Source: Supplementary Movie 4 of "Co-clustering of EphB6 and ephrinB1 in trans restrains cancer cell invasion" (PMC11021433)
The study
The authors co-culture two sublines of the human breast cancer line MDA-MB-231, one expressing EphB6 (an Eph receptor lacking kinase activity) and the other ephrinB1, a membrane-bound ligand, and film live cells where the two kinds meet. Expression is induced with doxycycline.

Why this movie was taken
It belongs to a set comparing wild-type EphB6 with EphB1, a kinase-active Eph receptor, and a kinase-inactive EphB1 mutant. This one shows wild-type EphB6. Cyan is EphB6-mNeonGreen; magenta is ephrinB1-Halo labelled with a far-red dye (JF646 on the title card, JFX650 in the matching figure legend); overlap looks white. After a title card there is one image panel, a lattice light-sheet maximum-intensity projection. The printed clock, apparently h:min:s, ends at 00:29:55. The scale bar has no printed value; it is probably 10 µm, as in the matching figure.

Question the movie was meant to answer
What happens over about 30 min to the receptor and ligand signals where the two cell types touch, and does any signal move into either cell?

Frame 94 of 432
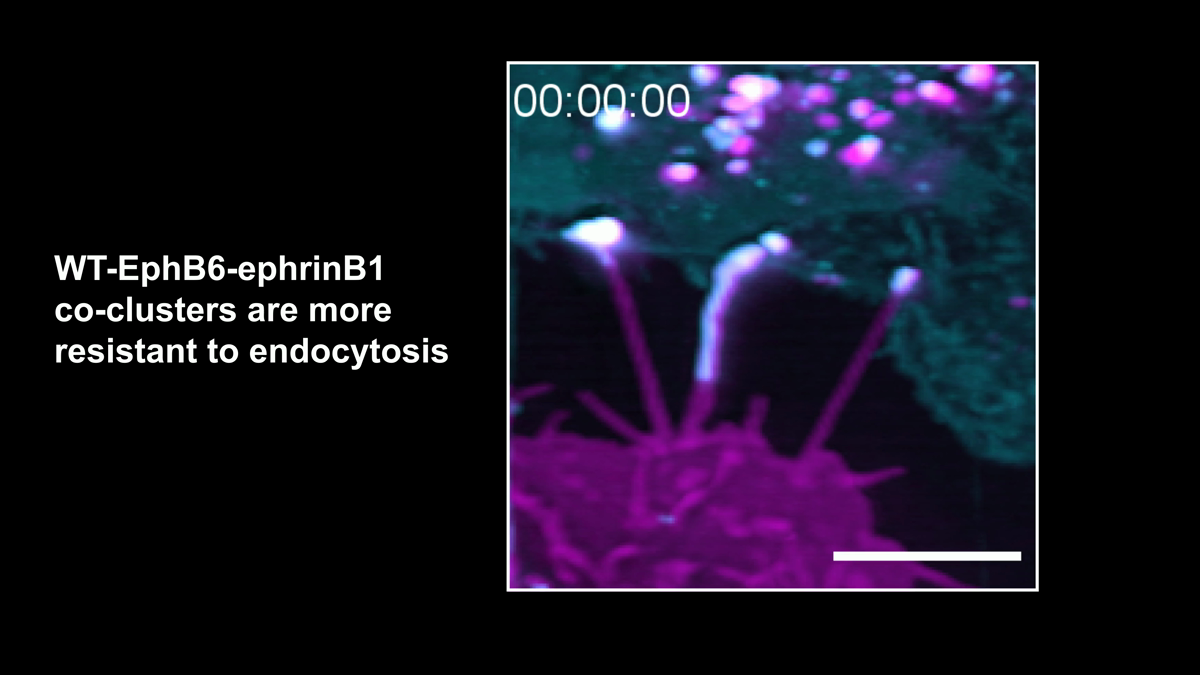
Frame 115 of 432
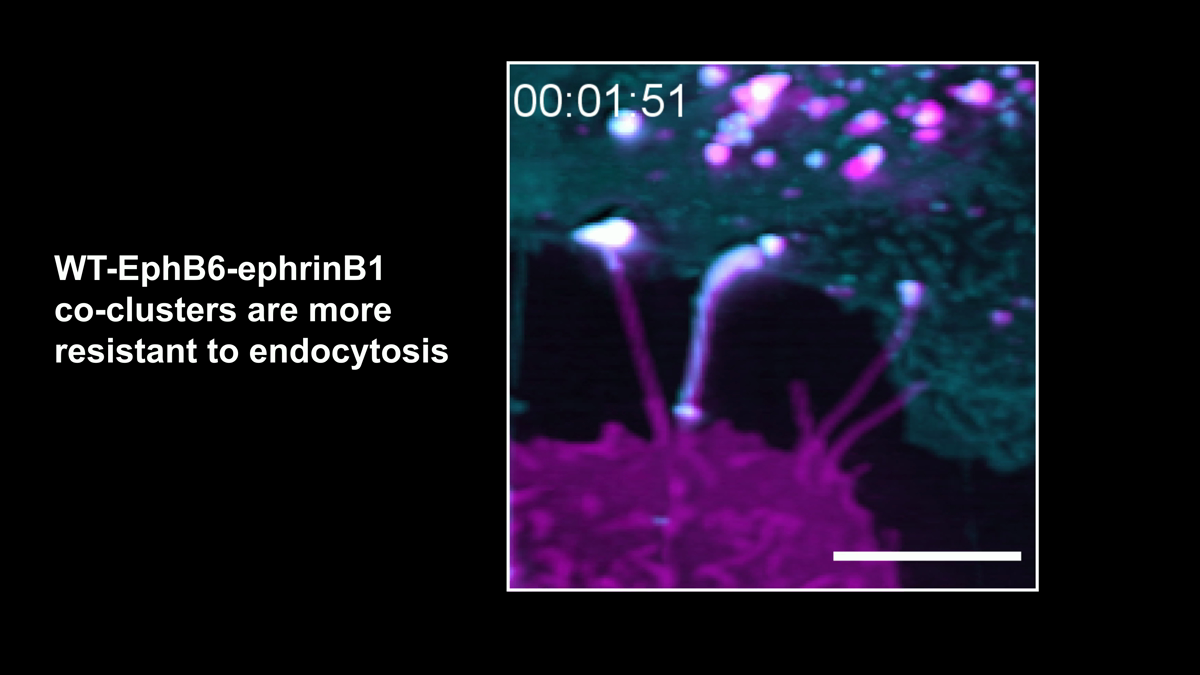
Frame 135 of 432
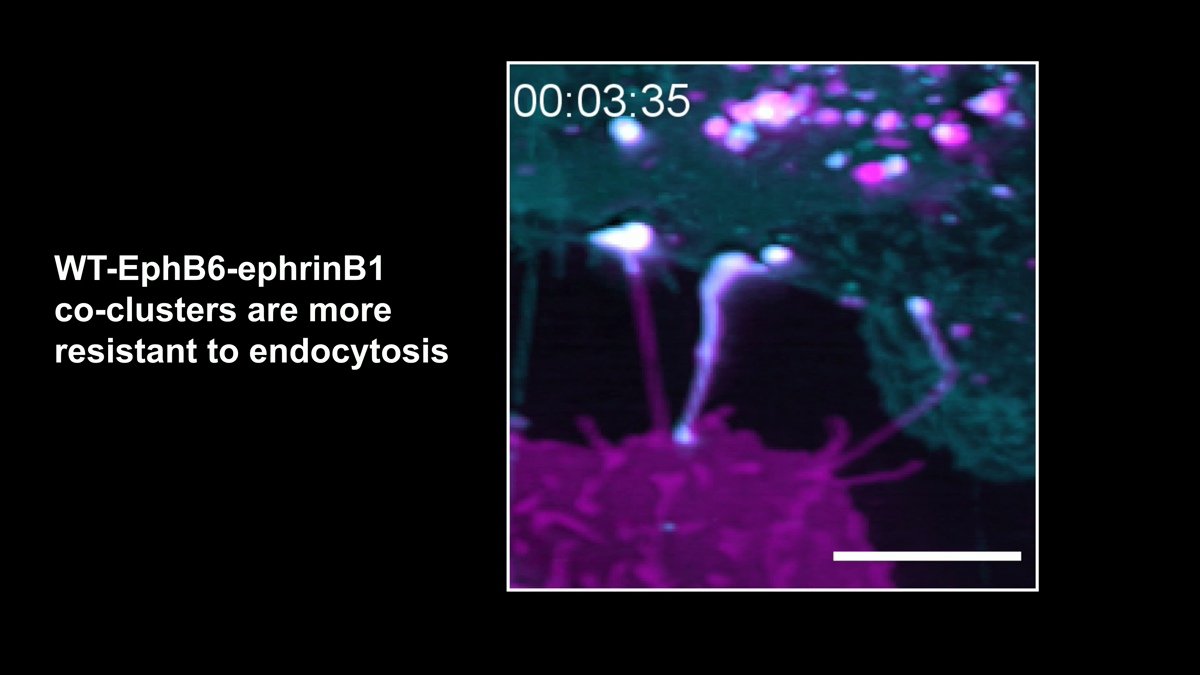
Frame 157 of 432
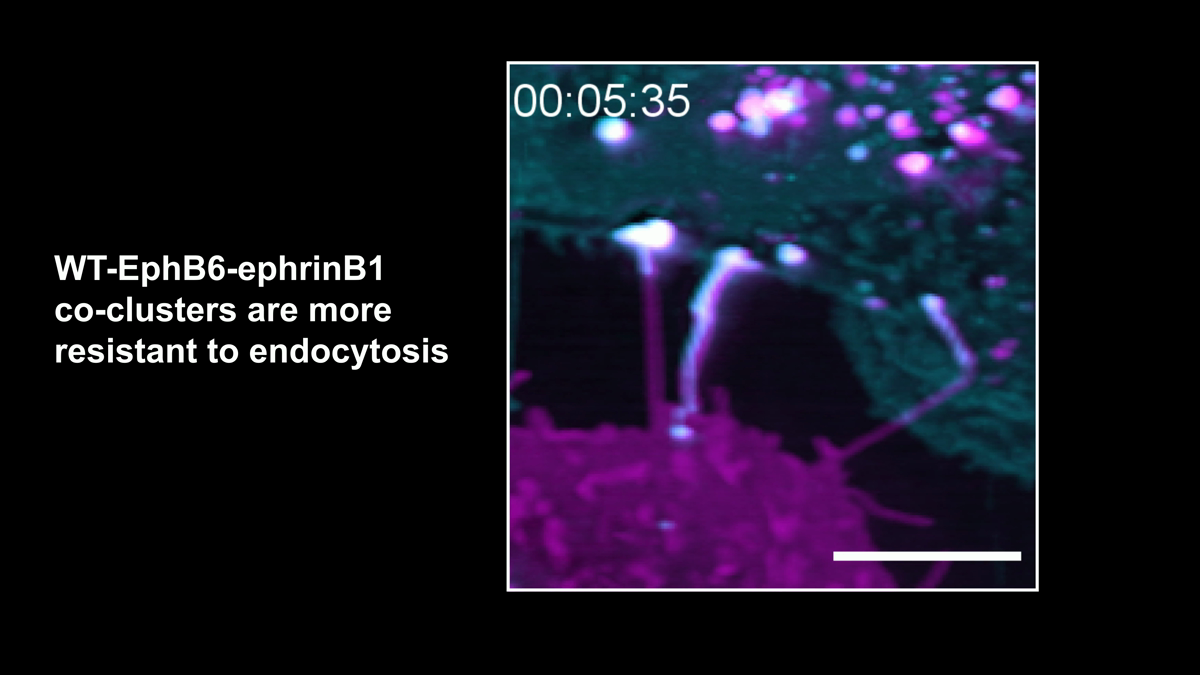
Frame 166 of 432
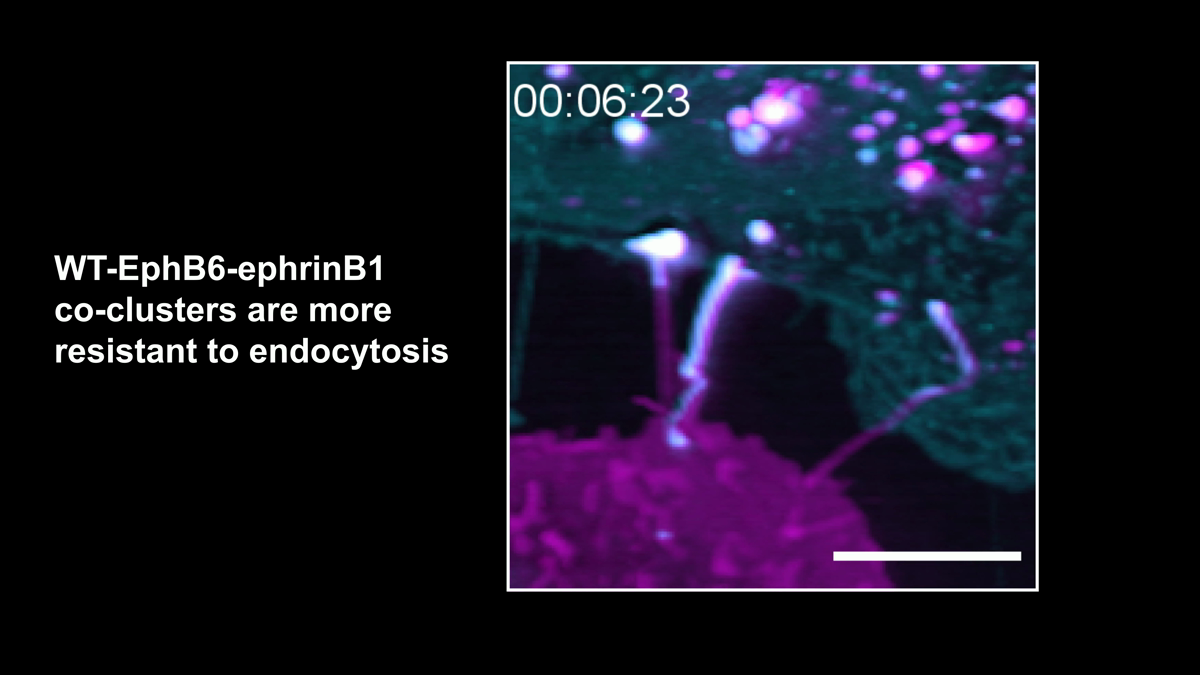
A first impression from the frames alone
A sharp EphB6 front advances along ephrinB1 filopodia to the opposite cell, then stops there. Seen: the receptor-positive segment of the middle bridge has an abrupt end, which draws back slightly and then advances to the ephrinB1 cell body by about frame 115-124. On the right filopodium, receptor spreads from the tip almost to the base by frame 343, with the EphB6 margin clear of the lower shaft. At the middle bridge the signal stays as a compact knob at the cell body for the remaining time and does not spread over the ligand-rich surface. Inference: an EphB6 protrusion or sheath is guided by ligand on a thin shaft, and either curvature or protrusion mechanics may stop it on the flatter body. An abrupt end suits a membrane edge better than diffusing free receptor.

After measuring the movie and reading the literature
Receptor coat advances along filopodia, pausing at base
On 2 of 3 thin protrusions in this movie a coat of the receptor EphB6 spreads down to the base of the ligand cell, in the sharpest case at about 2 µm per minute followed by a near-stop; the advance is the tubule formation the source paper describes, and why it stops is untested.

The tests that would decide the cause cannot be run on these files: there is no live membrane or actin marker, no bleach mark and no flat-ligand comparison. One counter-case also comes first. Of three ephrinB1 filopodia touching the EphB6 cell, the left one keeps a bare shaft: its coat covers only 2.5-3.9 of 9-13 µm from 16 to 30 min, though its shaft carries ligand.

On the other two, receptor reaches the base. The middle bridge is the clear case. Its receptor ends abruptly on a ligand-positive shaft, draws back about 1.3 µm, then advances at 2.2 µm/min and meets the ligand cell's edge at 2.0 min. It then creeps no faster than the cell drifts, and the body beyond shows next to no receptor. The right coat is at the base by about 23 min, but from 5 to 19 min it overlaps the EphB6 cell in projection. So a clean advance and stop is 1 of 3, full coating 2 of 3.

'Compact knob' needs amending: it grows about 2.5-fold in area, partly after a neighbouring filopodium merges. In the last 90 s or so receptor just above it falls to background while ligand stays.

Elsewhere, 2 of 2 tubules followed in Movie 6 reach the ligand cell, one at 2.0 µm/min. Movie 5 has finished tubules and flat patches; Movie 7 could not be scored. The two EphB1 movies show puncta or short runs, by eye.

The sheath is the source paper's own conclusion, supported by direction counts, SIM, cryo-ET and a membrane dye in fixed cells. Figure 2c prints this movie's first and last frames, and Figure 3a shows a knob at the ligand cell. In the text read I found no front speed, halt, knob growth or late gap.

Curvature as the cause of the stop is not supported: flat co-cluster patches lie along ligand-cell margins in Movie 5. A lead remains. The Discussion calls cluster movement lateral diffusion, but on the middle bridge streaks in both channels go baseward at 2.4-3.0 µm/min between 3 and 11 min, with the reverse direction anticorrelated. After 11 min the bias is weak. Figure 1c already shows clusters travelling towards ephrinB1 cells, so direction as such is not new. Pulling by ligand-cell actin and pushing by the EphB6 cell remain undecided.

The advance is real and its main meaning published; what is left rests mostly on one bridge.

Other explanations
1) Baseward transport in the ephrinB1 filopodium carries co-clusters and edge to the base. FOR: directed streaks in both channels at 3-11 min, growth of the knob, an EphB1 patch ending at a base in Movie 2, and Fig. 1c with clusters moving along tubules into ephrinB1 cells. AGAINST: no actin marker; streaks weak after 11 min; streaks measured on one bridge; bare left filopodium not carried. About 40%, compatible with a sheath. 2) EphB6 protrusion pushes forward by its own actin. FOR: draw-back then steady advance. AGAINST: does not itself predict baseward streaks behind the front. About 35%. 3) Lateral diffusion, the paper's own wording for cluster movement. AGAINST for the middle bridge at 3-11 min: direction is strongly one-sided; later periods cannot exclude it. About 10%. 4) Receptor transferred to the ligand cell: poor for the advance (10%, shaft continuous to the EphB6 cell), possible for the late knob (about 40%). 5) Curvature stop: Movie 5 flat patches and Fig. 3d speak against it; about 10%. 6) Projection overlap: accounts for the right coat's apparent extent at 5-19 min, not the middle front.

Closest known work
PMC11021433 (source, opened) is nearest: same engulfment and cluster movement along tubules; left over as new are the front speed, the near-stop, knob growth, baseward bias and late gap, each from one bridge except speed (two). PMC6781437 (opened, passages): EphB/ephrinB trogocytosis in both directions via Gulp1; same family and membrane transfer, no coat along a shaft in the passages read. Abstracts only, not opened: PMC5836524 (EphB2-ephrinB1 trans-endocytosis), PMC9455874 (adhesive versus protrusive zipper in phagocytosis), PMC2518865 (directed transport of surface-bound particles along filopodia).

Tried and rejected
Curvature stop: contradicted by Movie 5 patches. Universal advance on ligand-rich filopodia: contradicted by the left one. Knob 'triples': reduced to about 2.5-fold without shaft. Late streaks: not convincing. Movie 6 upper knob after about frame 665 meets the mask limit and the lower trace jumps near 780; neither used. Script failure, a check, rerun as 34. Missing tests that no file here can supply: membrane dye or actin label in live cells, photobleaching marks, binding-dead ligand filmed at this resolution, flat versus thin ligand surfaces.

